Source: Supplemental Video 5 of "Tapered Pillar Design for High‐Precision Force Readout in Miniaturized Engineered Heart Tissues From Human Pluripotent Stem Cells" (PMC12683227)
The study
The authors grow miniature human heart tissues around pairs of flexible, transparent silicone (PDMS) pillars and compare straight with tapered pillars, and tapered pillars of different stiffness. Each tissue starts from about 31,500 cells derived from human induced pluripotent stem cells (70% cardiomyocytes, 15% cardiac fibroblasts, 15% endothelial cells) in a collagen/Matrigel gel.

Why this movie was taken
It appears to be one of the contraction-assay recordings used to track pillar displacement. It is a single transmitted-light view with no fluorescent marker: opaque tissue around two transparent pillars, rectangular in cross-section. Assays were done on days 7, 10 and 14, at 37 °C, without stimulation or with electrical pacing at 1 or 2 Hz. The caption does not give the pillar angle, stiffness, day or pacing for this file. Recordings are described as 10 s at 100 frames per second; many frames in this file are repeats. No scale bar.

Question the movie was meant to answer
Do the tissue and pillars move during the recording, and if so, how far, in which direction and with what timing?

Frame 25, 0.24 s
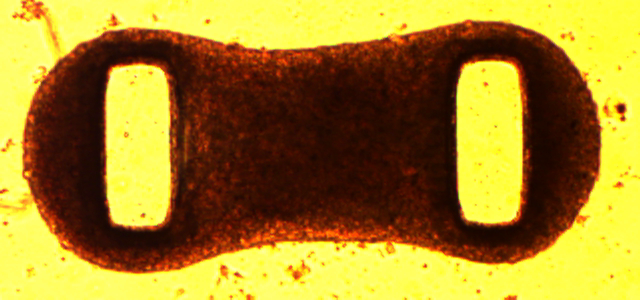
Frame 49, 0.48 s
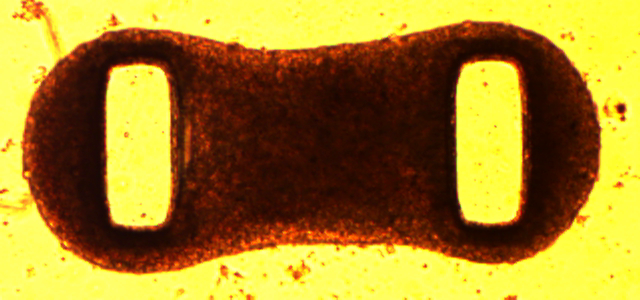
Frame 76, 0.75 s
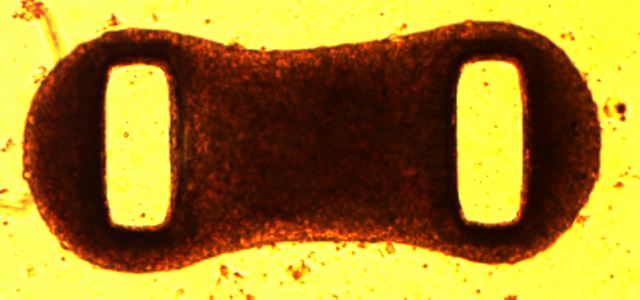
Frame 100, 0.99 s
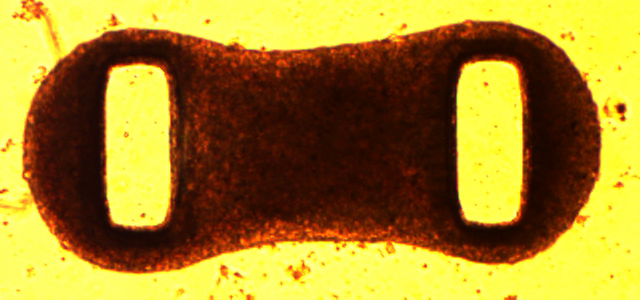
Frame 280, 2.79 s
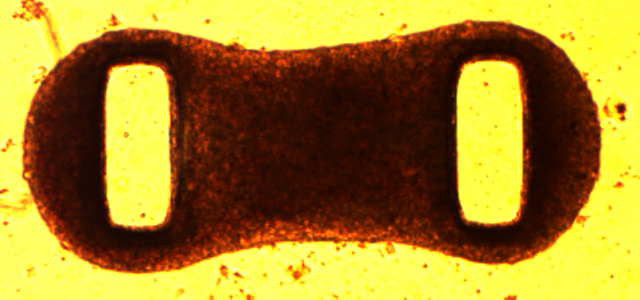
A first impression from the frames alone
Strip at one anchor opens optically on every beat without a matching change at the other. Seen: in all ten beats the kymograph shows the strip switching from dim to bright and back. It is straight, runs parallel to the pillar wall, covers only about the middle third of the face, and no counterpart is evident at the other pillar. The notes record neighbouring tissue moving inward two to three times as far as this pillar, while tissue and pillar move similarly at the other end. Established: a band looped around two posts carries load mainly around their outer faces, so tissue on an inner face can be weakly loaded and free to separate. Inference: the tissue is probably poorly bonded to this inner face and draws off it with each beat, held near the corners. That would be a cyclic local failure of coupling, which pillar tracking alone would miss.

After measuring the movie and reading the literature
Known gap beside heart-tissue pillar brightens each beat
In this lab-grown heart tissue, a thin see-through strip that is already there beside one silicone pillar gets brighter and slightly wider with each heartbeat; a sister recording shows the same, and it looks like a known gap that the paper says its new pillar shape removed.

What cannot be settled comes first. No side view, dye or blocked-contraction recording exists, so whether tissue is separated from the pillar is untested, and the file's pillar angle is not given.

The observation is real. A straight strip beside the left pillar brightens in ten of ten beats, red 98 to 149 with nearly identical swing, while the background neither changes nor moves. The same detector gives a rise 4.7 times the interior maximum at the left pillar and 0.2 times at the right.

The interpretation needs trimming. The strip is visible at rest. Its pillar-side edge is nearly fixed, its tissue-side edge moves inward 1.4 px, and its apparent width goes from 5.2 to 6.8 px. This fits a standing gap exposed further by each contraction better than tissue bonded at rest and pulled off each beat. Tissue near the strip does move 2.5 times as far as the pillar, but equally above and below it, and a similar excess occurs at all four pillars of Videos 4 and 8, where I recognised no discrete slit. The contrast with this movie's right pillar is softer than stated.

Across six movies, 3 of 12 anchors show a strong beat-locked strip: this one and both in Video 7. Three more have weaker rises. Widening was measured in 2 of the 3: Video 7's right window goes from 12.2 to 13.6 px, but its left strip brightens without widening (6.3 to 5.6 px). That last result favours a stretched film or an optical effect there, and I lowered the probability for it. The strip is also dimmer than open background.

The source paper names the likely cause: the 'V-neck', where tissue does not adhere fully to the pillar's inner side and a transparent shadow appears. ForceTracker (PMC11825004) describes and masks the same cell-free area. Both were opened. The source says tapering eliminates it, yet Fig 3A shows a small crescent at an 80° pillar. Figs 4, 5 and 6 plot contractile readouts only. Whether this movie is itself tapered is only suggested: its window size matches Video 7 and differs from square-cornered Video 3, but my shape measure did not separate them.

Left as new: beat-locked brightening of such a gap at 3 of 12 anchors, widening at 2. Effect on force readout was not tested. Verdict: a real local feature, a modest new case of a known effect, mainly a caution about the word 'eliminated'.

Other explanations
(1) A thin film of tissue or matrix that stays attached and transmits more light when stretched, about 20%. For: orange colour, Video 7 left brightening without widening. Against: standing bright window at Video 7 right. Not excluded.
(2) Optics: refraction by the tilting pillar wall, about 10%. For: near-fixed pillar-side edge; brightening without widening at Video 7 left. Against: similar wall motion at this movie's right pillar (0.83 against 0.69 px) with no strip; the tissue-side edge moves here and at Video 7 right.
(3) The first reader's cyclic failure, attached at rest and drawn off each beat, about 4%. Against: visible at rest, the same in ten beats. Tissue outrunning the pillar does not diagnose it: excess at both pillars of Video 4 (+1.11, +1.46 px) and Video 8 (+1.30, +1.69), where no discrete slit was recognised. Motion of a post above the focal plane may contribute (established beam mechanics, not tested).
(4) Lamp, drift or compression, under 1%: flat, unmoving background.

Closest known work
Nearest is the source, PMC12683227 (opened, passages): same kind of gap and cause; differs in saying tapering removes it and, in the passages read, not describing change within a beat. PMC11825004 (ForceTracker, opened, passages): transparent cell-free 'V-shape' on the inner side of rectangular pillars, masked in S7 Fig (figure not seen). Left as new: beat-locked brightening at 3 of 12 anchors, with widening measured at 2. PMC5785460 (cited there for the V-shape) is not in the open collection. PMC12895230 and PMC11304080 (keyword passages): no such gap in what was returned.

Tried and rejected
Failed: first phase-correlation call. Grid-started fits stuck at 0.0 for many tiles, not used. Video 3 left gave an implausible -0.78 px; Video 3 kinematics not used. A strip lead of about 10 ms is below the 20 ms sampling.
Went against me: Video 7 left does not widen; window-shape test for taper failed, since corner filling in this movie (0.922-0.925) overlaps Video 3 (0.861-0.932). Window size does group this movie with Video 7 (64-66 by 162-163 px) apart from Videos 4, 6, 8 (70-72 by 152-156) and Video 3 (67-73 by 175), which suggests but does not prove a tapered design. My earlier 'no strip' for Videos 4, 6 and 8 was too clean: weaker rises of 2.5-3.3 times the interior maximum exist. Right-pillar tissue in this movie also outruns the wall in some tiles. Searches for cyclic tissue-post detachment found nothing closer.

